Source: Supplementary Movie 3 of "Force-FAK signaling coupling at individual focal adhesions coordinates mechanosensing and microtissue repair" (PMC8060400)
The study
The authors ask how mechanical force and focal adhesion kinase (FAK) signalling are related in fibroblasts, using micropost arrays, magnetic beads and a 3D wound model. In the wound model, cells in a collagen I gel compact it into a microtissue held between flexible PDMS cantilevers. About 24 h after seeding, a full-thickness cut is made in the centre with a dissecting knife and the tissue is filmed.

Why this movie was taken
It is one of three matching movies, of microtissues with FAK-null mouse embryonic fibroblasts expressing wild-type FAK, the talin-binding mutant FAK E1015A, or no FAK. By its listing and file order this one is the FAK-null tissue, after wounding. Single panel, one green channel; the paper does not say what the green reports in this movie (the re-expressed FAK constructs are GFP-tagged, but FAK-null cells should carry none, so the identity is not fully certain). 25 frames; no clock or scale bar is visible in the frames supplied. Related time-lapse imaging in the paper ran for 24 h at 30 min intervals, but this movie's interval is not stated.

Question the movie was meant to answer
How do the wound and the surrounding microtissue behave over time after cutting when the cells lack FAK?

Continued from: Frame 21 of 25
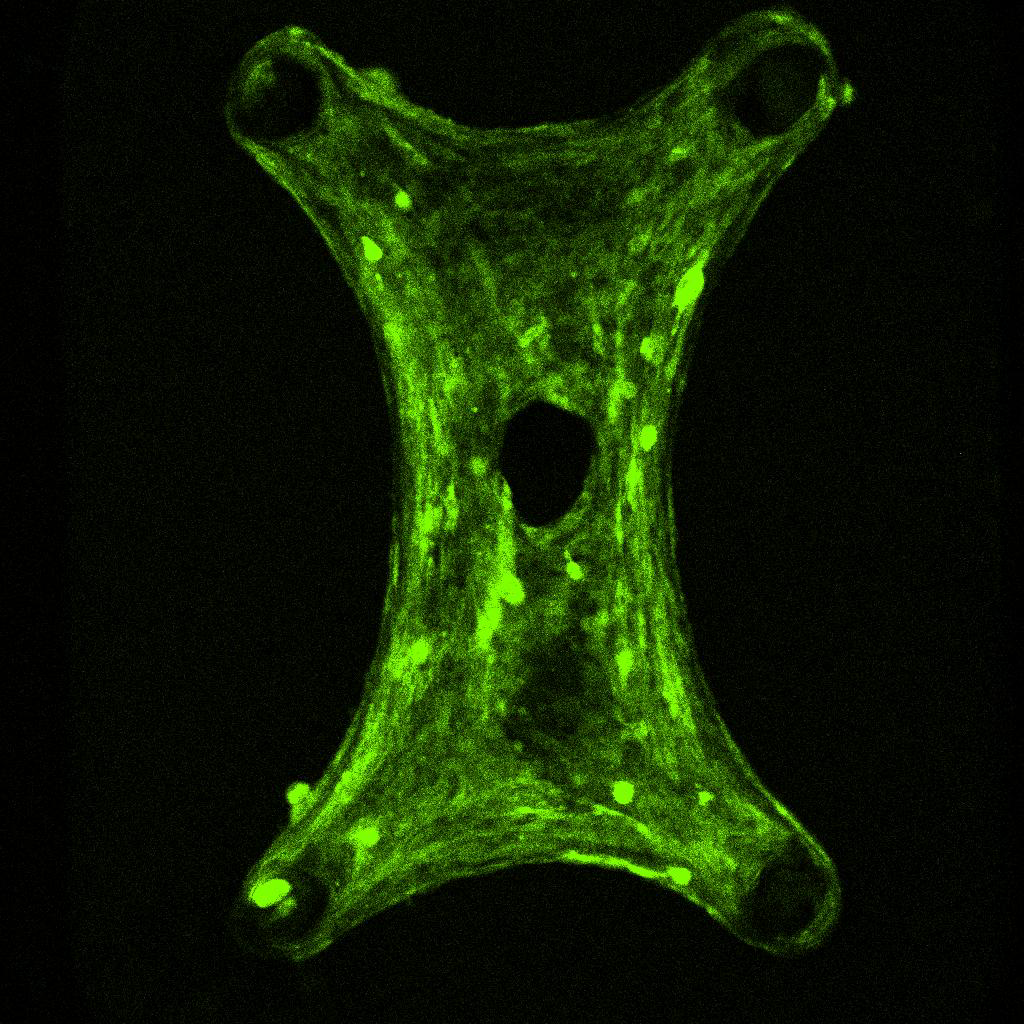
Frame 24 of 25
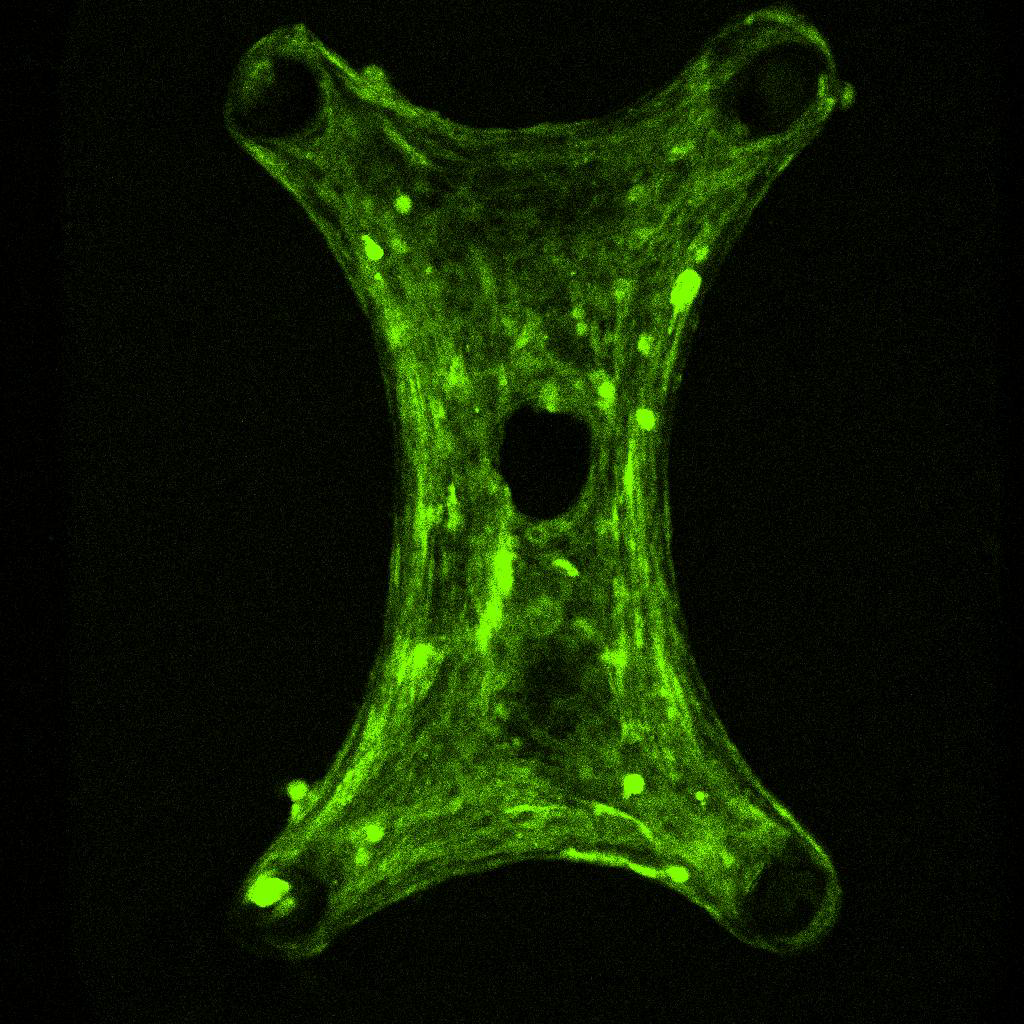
The tissue resumes modest closure, so the stall and slight reopening were not a fixed end point, although the gap is still a little larger than at the twelfth frame. The gap shortens by slightly under a tenth, most clearly between the twenty-second and twenty-third frames, as the upper and lower margins both move inward. Its width falls about 5% and the waist 2 to 3%, so whole-tissue contraction could explain part of the narrowing but not the shortening. Cells at the two ends are probably drawing in matrix or filling locally, against the post-to-post tension.

The spindle's tip withdraws from the rim and its rounder body merges into a compact, elongated form, supporting retraction. Below the gap, a small cell loses its thin process toward the wound, then lengthens in a new direction, so it is probably releasing and remaking attachments. The upper-rim strip condenses into a small body beside a slight inward bulge, while a nearby elongated cell rounds up. If FAK is absent, adhesion remodelling and slow closure probably persist, but the wound remains open.

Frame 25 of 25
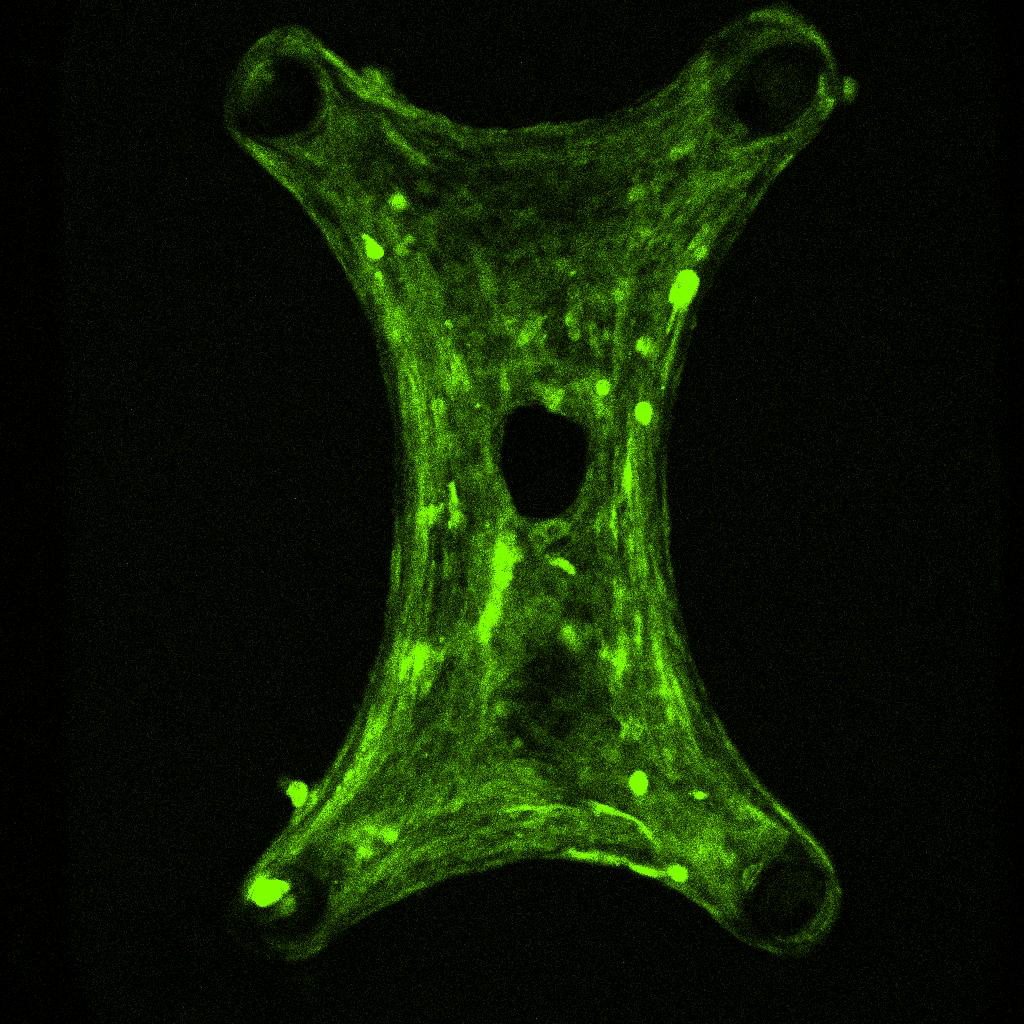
The tissue ends the movie with its wound still open, and the modest closure I described is not clearly sustained in this last interval. The gap keeps nearly the same width and the upper margin eases back slightly, so its length is unchanged or a little greater, while the waist barely narrows. Opposing tensions at the rim are probably close to balance again. The irregular side margin near the spindle smooths into a straight taper, as though a local attachment released or tension evened out along the edge.

Cells stay active. The spindle's upper end broadens just off the rim, and near one lower post a round cell loses its compact form, leaving dim, spread material; it may have respread or divided, but no split is visible.

Across the movie, the tissue closes the gap quickly at first, then slowly until about the twelfth frame, lets it reopen by nearly a fifth by about the nineteenth, and recovers most of that loss by the end, even as it keeps contracting. If FAK is absent, contraction and rim remodelling do not require it, but completing closure might; only comparison with the matching tissues can test that.

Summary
Fibroblasts pull on collagen against four posts, so wound behaviour depends on rim forces, cell movement and tissue tension. The green label's identity is uncertain, and I read it as cell distribution. By frame 3, the ragged cut gains smoother arcs. By frame 6, it is a smooth oval with roughly a quarter to a third of its initial area, while the waist narrows only about 10%. Local filling or rim pulling therefore probably accompanies overall contraction.

Frames 6–12 bring slower closure, to the smallest gap of the movie. The gap then reopens by nearly a fifth in area up to frames 19–20, starting as a strand at the lower margin is lost, while the waist keeps narrowing. It shrinks again by frame 25 but ends about 4–5% larger than at frame 12, and about a fifth to a quarter smaller than at frame 6. Over the movie, the waist narrows by roughly 27% while the posts barely move, so the flanks bow inward and compact. Rim cells align, round up, stretch and retract, but no lasting complete cell ring is visible. The frame interval is unknown, so I cannot give hours or rates.

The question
If this is the FAK-null tissue, as listed, it can contract, smooth a cut and close most of it, but does not finish within 25 frames. Frames 1, 3 and 6 show the rapid phase; frames 12 to 20 show slight reopening despite continued narrowing; frames 21–25 show limited further closure and the remaining hole. The companion movies sharpen this. All three tissues narrow at the waist by almost the same amount, 27–28%. The wild-type wound is down to about 4% of its starting area by frame 5 and has no clear main hole by about frame 10, only small dim gaps. The E1015A wound shrinks to about a quarter by frame 6, pauses until about frame 15, then shrinks to a small slit, about 6%, at frame 25. This tissue also reaches about a quarter by frame 6 but still has about a fifth by the same measure at the end. The difference therefore lies in completing closure, not in overall contraction. A FAK inhibitor likewise hinders mainly the later, fibronectin-building stage in similar tissues (PMC4799373), so poor rim migration or scaffold assembly is a plausible cause, though neither is imaged here. One tissue per genotype, a cut somewhat larger here, an unidentified label and an unknown interval mean the movies do not prove it.

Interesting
First, the wound edge beside the cable-like band advances farther than the opposite edge between frames 1 and 6, even after allowing for inward movement of the outer borders; the opposite edge moves hardly more than its border. Dense aligned cells may supply migrants or pull in matrix. I am fairly sure of the asymmetry, not its cause. Nuclear tracking, collagen imaging and cuts at different positions could test it.

Second, after frame 12 the gap enlarges while the flanks keep tightening. Axial tension, loss of rim connections or a stiff rim may hold it open. I am confident of the mismatch, less so of the cause. Laser cuts at the rim or flanks, plus local myosin inhibition, could locate the opposing forces. The intact contraction is itself notable, since fibroblasts with kinase-dead FAK were reported not to contract their collagen matrix detectably (PMC5311912); that assay followed single invading cells.

Third, signal across the spread tissue falls by over a third from frame 1 to 25, while some compact cells stay bright. The companion tissues fade by about a third or more too, so this is probably bleaching or dye loss rather than an effect of missing FAK; thinning or cell loss is not excluded. Unexposed controls, nuclear counts and z-stacks would help.

